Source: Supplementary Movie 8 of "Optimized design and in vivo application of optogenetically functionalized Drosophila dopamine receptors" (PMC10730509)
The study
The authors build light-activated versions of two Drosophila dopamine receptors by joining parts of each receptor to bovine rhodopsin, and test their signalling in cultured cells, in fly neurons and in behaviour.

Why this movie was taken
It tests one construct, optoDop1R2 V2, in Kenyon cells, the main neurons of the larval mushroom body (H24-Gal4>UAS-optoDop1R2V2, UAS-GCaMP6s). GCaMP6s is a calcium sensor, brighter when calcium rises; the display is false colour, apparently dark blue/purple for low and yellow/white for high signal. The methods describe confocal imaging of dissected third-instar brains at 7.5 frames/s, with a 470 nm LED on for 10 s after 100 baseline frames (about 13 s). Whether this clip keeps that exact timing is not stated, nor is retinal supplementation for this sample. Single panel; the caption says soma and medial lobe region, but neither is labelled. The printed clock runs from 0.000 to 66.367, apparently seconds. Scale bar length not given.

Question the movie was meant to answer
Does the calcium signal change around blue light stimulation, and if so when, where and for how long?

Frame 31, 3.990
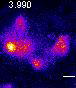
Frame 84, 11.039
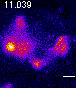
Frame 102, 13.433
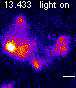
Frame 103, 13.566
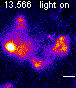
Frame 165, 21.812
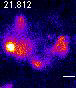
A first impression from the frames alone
The calcium signal steps to its plateau across one sharp scan border, with no visible rising phase. Seen: frame 101 is at rest. In frame 102 the brightest domain, its neighbour and the tapering tip have stepped, while the larger linked patch has not. In frame 103 the larger patch has stepped too, and the first domains climb no further. The straight border cutting through one patch makes this order a scan order, not a wave through the cells. Known: Gq, phospholipase C and IP3 signalling normally needs tens of milliseconds to seconds to raise calcium, and GCaMP6s also rises slowly. Inference: either the scan paused mid-frame during the LED and the real rise went unrecorded, or the light changed the sensor or its excitation at once. Any rise time read from this clip would be an artefact. The first recorded post-light level may be a late phase of the response.

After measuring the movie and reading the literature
Calcium jump is a gap in the recording
The fly neurons seem to brighten in one instant because the movie contains no images from the blue-light period and resumes partway through a frame, so the real rise in calcium was not shown.

Raw timestamps and a retinal-free movie would be the decisive tests, and neither is available. What follows rests on one calcium movie, two cAMP movies and the paper's figures.

Larval Kenyon cells carrying a light-activated dopamine receptor seem to switch at once from rest to a calcium plateau. The first reader suspected a gap in the recording. The pixels support that.

Frame 101 is at rest. In frame 102, everything left of column 38 has completed its step (0.995 of the final change) and everything right of it has not begun (-0.007). The border is one pixel sharp and cuts one patch in two. By frame 103 the right side has stepped too, and neither side climbs further. No other frame from 11 to 400 has a comparable border.

One scan line takes about 1 ms (inferred), while GCaMP6s itself responds in about 20 ms at 20 C. A rise filmed as it happened would spread over many lines, so the border must join two separate moments. A one-frame jump occurs in 3 of 3 movies, a mid-frame border in 2 of 3 and a saturated scan line, probably LED light, in 1 of 3. Had the 10 s of light been filmed, about 75 frames should carry a raised background. None do, and the same test finds an added offset of one display unit in all three movies.

An instant effect of light on the sensor fits poorly as the main cause: the step differs between regions, and lobes without retinal show no upward jump. Some evidence points to a small contribution, though: slight retinal-free steps in Supplementary Fig. 5 and a small lasting background rise in this movie.

The source paper already shows the gap. Fig. 4 and Supplementary Fig. 5 leave the light period blank, and the Methods give detector overexposure as the reason, though only in the two-photon passage. In the review file the authors agree they did no kinetic studies.

The remaining lesson is practical. The printed clock skips the gap, so later times probably fall about 10 s short, and the 'light on' label runs to frame 105, probably after the light. Rise time and any peak during light cannot be read from this clip. The signal mostly declines from its first post-light value, but some averaged traces still climb, so whether the peak was missed is untested.

Seen: the border, its uniqueness, the jumps, the blank intervals in the figures. Inferred: that the scan paused rather than images being cut, and for how long. This is a documented recording gap, not new biology.

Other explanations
1. Continuous scanning with LED-overexposed images removed later: about 9%. Same missing interval and same consequence for the reader. Against: it must join two part-frames at one clean line; Movie 6 shows only about one to three contaminated lines. For: not excluded without raw files.
2. Instant change in sensor, excitation or detector gain as the main cause: about 2%. Against: step differs by region (+0.08 to +0.40), dark upper-right area +0.01; retinal-free lobe trace in Fig. 4h has no upward jump, n=7 or 11 brains. For a minor contribution: retinal-free traces step up slightly in Supplementary Fig. 5g, 5h, 5i and 5m (by eye), and the Movie 8 background rises slightly. In Movie 6 an upper-right area of unknown identity rose from 10.8 to 25.3 and decayed back to 10.1.
3. Real wave across the lobes: under 1%. Straight one-pixel border through one patch.
4. Compression-block artefact: under 1%. Border off the block grid; Movie 6 has a border as a row.
5. Focus or position shift during the gap: not excluded in this one brain as a contributor to step size; it does not explain a border without a gap.

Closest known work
PMC10730509 (opened, the source paper): nearest. Same experiment; its figures already omit the light interval, and its two-photon Methods give detector overexposure as the reason. What is left: only the mid-frame border, and the clock and label mismatch, in this movie file.
PMC5138832 (opened): in-vitro GCaMP6s kinetics, 20 ms response at 20 C. It supports the argument that a one-line jump is too sharp; it does not deal with imaging gaps.
Search abstracts only, not opened: PMC3586699 and PMC12640144 (combining indicators with optogenetics, and crosstalk), PMC4575167 (GCaMP green-to-red photoconversion by 450-500 nm light). None describes this gap in its abstract.

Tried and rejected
- First intensity script failed on an import.
- Summed RGB as intensity: not monotonic in this colour map; replaced by lookup-table inversion.
- Row split in Movie 8 frame 102: weak; the scan line is vertical as displayed, so I infer the movie was rotated.
- LED-off step about 75 frames later: none in 3 of 3 movies, with an injected offset of 1 unit detected in 3 of 3. In Movie 8 an offset of 0.5 (-0.59) is hard to separate from the real -0.31.
- Stray-light line at the Movie 8 border: not convincing.
- Mid-frame border in Movie 7: none.
- Exponential fit for the tip: not usable.

